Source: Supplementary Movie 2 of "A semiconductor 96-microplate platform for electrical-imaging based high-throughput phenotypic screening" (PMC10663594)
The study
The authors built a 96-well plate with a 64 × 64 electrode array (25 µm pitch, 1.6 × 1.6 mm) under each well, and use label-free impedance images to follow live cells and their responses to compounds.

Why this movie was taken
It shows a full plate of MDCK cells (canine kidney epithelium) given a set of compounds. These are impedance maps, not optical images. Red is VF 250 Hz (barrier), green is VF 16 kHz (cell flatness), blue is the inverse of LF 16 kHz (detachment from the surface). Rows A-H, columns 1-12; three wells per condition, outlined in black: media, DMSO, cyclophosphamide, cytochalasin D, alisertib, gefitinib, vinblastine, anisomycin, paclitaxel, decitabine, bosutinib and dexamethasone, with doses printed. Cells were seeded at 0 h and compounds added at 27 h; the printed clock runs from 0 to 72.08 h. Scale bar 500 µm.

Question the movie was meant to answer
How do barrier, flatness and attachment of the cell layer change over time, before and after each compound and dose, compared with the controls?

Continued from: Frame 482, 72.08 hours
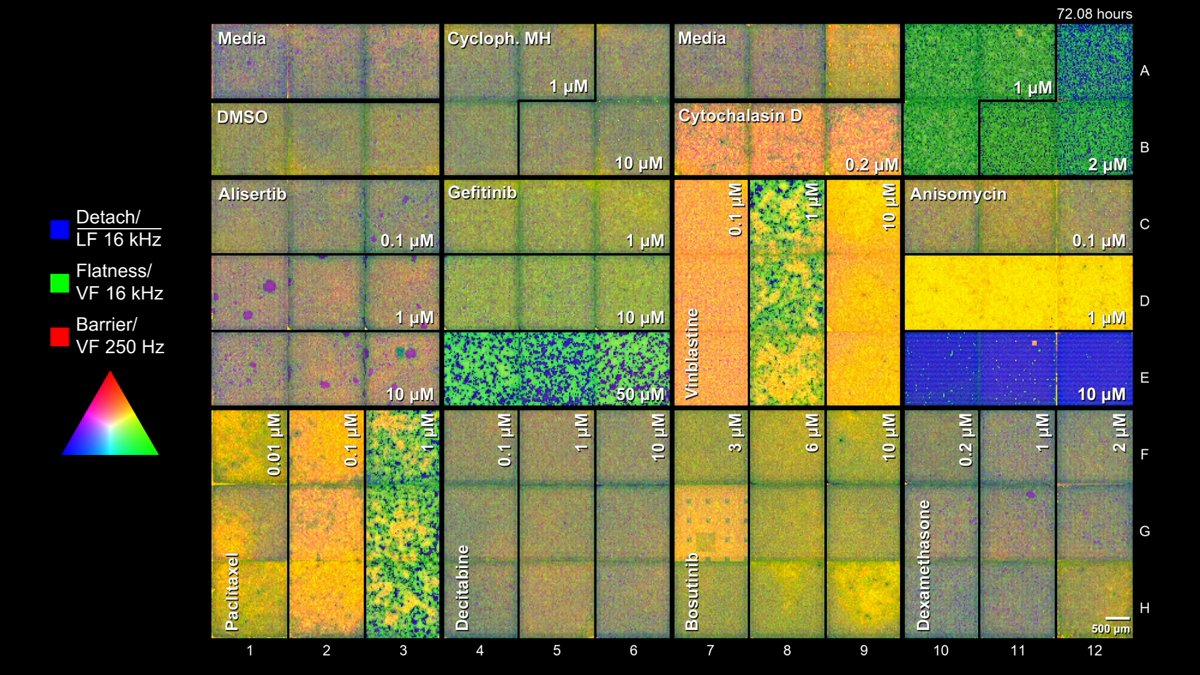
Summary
MDCK cells build an epithelium in steps that the electrodes separate: adhesion, spreading, then sealing. Detachment dominated at 0 h; footholds appeared by about 0.5 h and linked into a perforated sheet by 2.5 h. Barrier lagged, forming patches by 3.5 h and joining across most wells by 6 h, as expected if tight junctions follow continuous cell contact. The sheets were almost closed by 20.5 h and closely matched at 27 h.

After dosing, different supports failed at different speeds. The 1 and 2 µM cytochalasin D sheets lost barrier within hours, probably through collapse of junctional actin. Gefitinib at 50 µM opened holes by 34 h, partly resealed until about 50 h, then failed. At 10 µM, anisomycin first lowered flatness, then barrier, then cleared nearly all cells from about 37 h. Holes from 1 µM paclitaxel and vinblastine came later; paclitaxel sheets partly rebuilt by 72 h, vinblastine only in E8. Controls stayed closed, but lost flatness and gained diffuse detachment signal, mostly from about 35-42 h, and then lost barrier from about 47 h.

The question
The movie answers this partly. Frames from 0 to 27.01 h clearly show attachment, then flatness, then barrier. The 28.81, 50.07 and 72.08 h frames clearly separate strong cytochalasin D (barrier lost, many flat cells retained), 10 µM anisomycin (all three lost), 50 µM gefitinib, and 1 µM paclitaxel and vinblastine from controls. Alisertib at 1 and 10 µM brings the control-like drift forward, to about 30 h in most wells. Bosutinib delays it. Gefitinib at 1 and 10 µM delays flatness loss, yet barrier drops slightly sooner, deepest at 10 µM until controls catch up near 72 h. Cyclophosphamide, decitabine and dexamethasone end near controls. Barrier is clipped at the display maximum in intact sheets from before 20 h until about 45 h, so gains or small losses there are invisible; controls drift, and offset wells (A9, G7) stay atypical. Subtle effects need the underlying values.

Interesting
Vinblastine tears sheets at 1 µM but not at 0.1 or 10 µM, in all three wells. High doses may block cell-cycle entry or stabilize contacts through RhoA, activated by GEF-H1 that is released when microtubules depolymerize [PMC7399486]. The pattern is clear, the cause uncertain. Test with finer doses, live tubulin and histone imaging, and ROCK inhibition.

The control drift probably reflects crowding. In the paper's drug-free movie of MDCK wells at four seeding densities, flatness falls and diffuse detachment rises first in the densest well (about 30-34 h), then in the next, and little in the sparser two by 47 h. Here it is delayed or weak with compounds that can hinder division or protein synthesis: 1 µM anisomycin, vinblastine at 0.1 and 10 µM, 0.1 µM paclitaxel and 0.2 µM cytochalasin D. Alisertib, which blocks mitosis yet hastens the drift, does not fit cell number alone. Confidence is moderate. Test by counting nuclei, measuring cell height and changing medium.

Round spots in alisertib sheets combine detachment with retained barrier, emerging at about 50-56 h and enlarging after 60 h, suggesting fluid-filled domes. Confidence is moderate; a similar spot in G11 (dexamethasone) shows they are not exclusive. Confocal side views and ouabain could distinguish domes from local cell lifting.

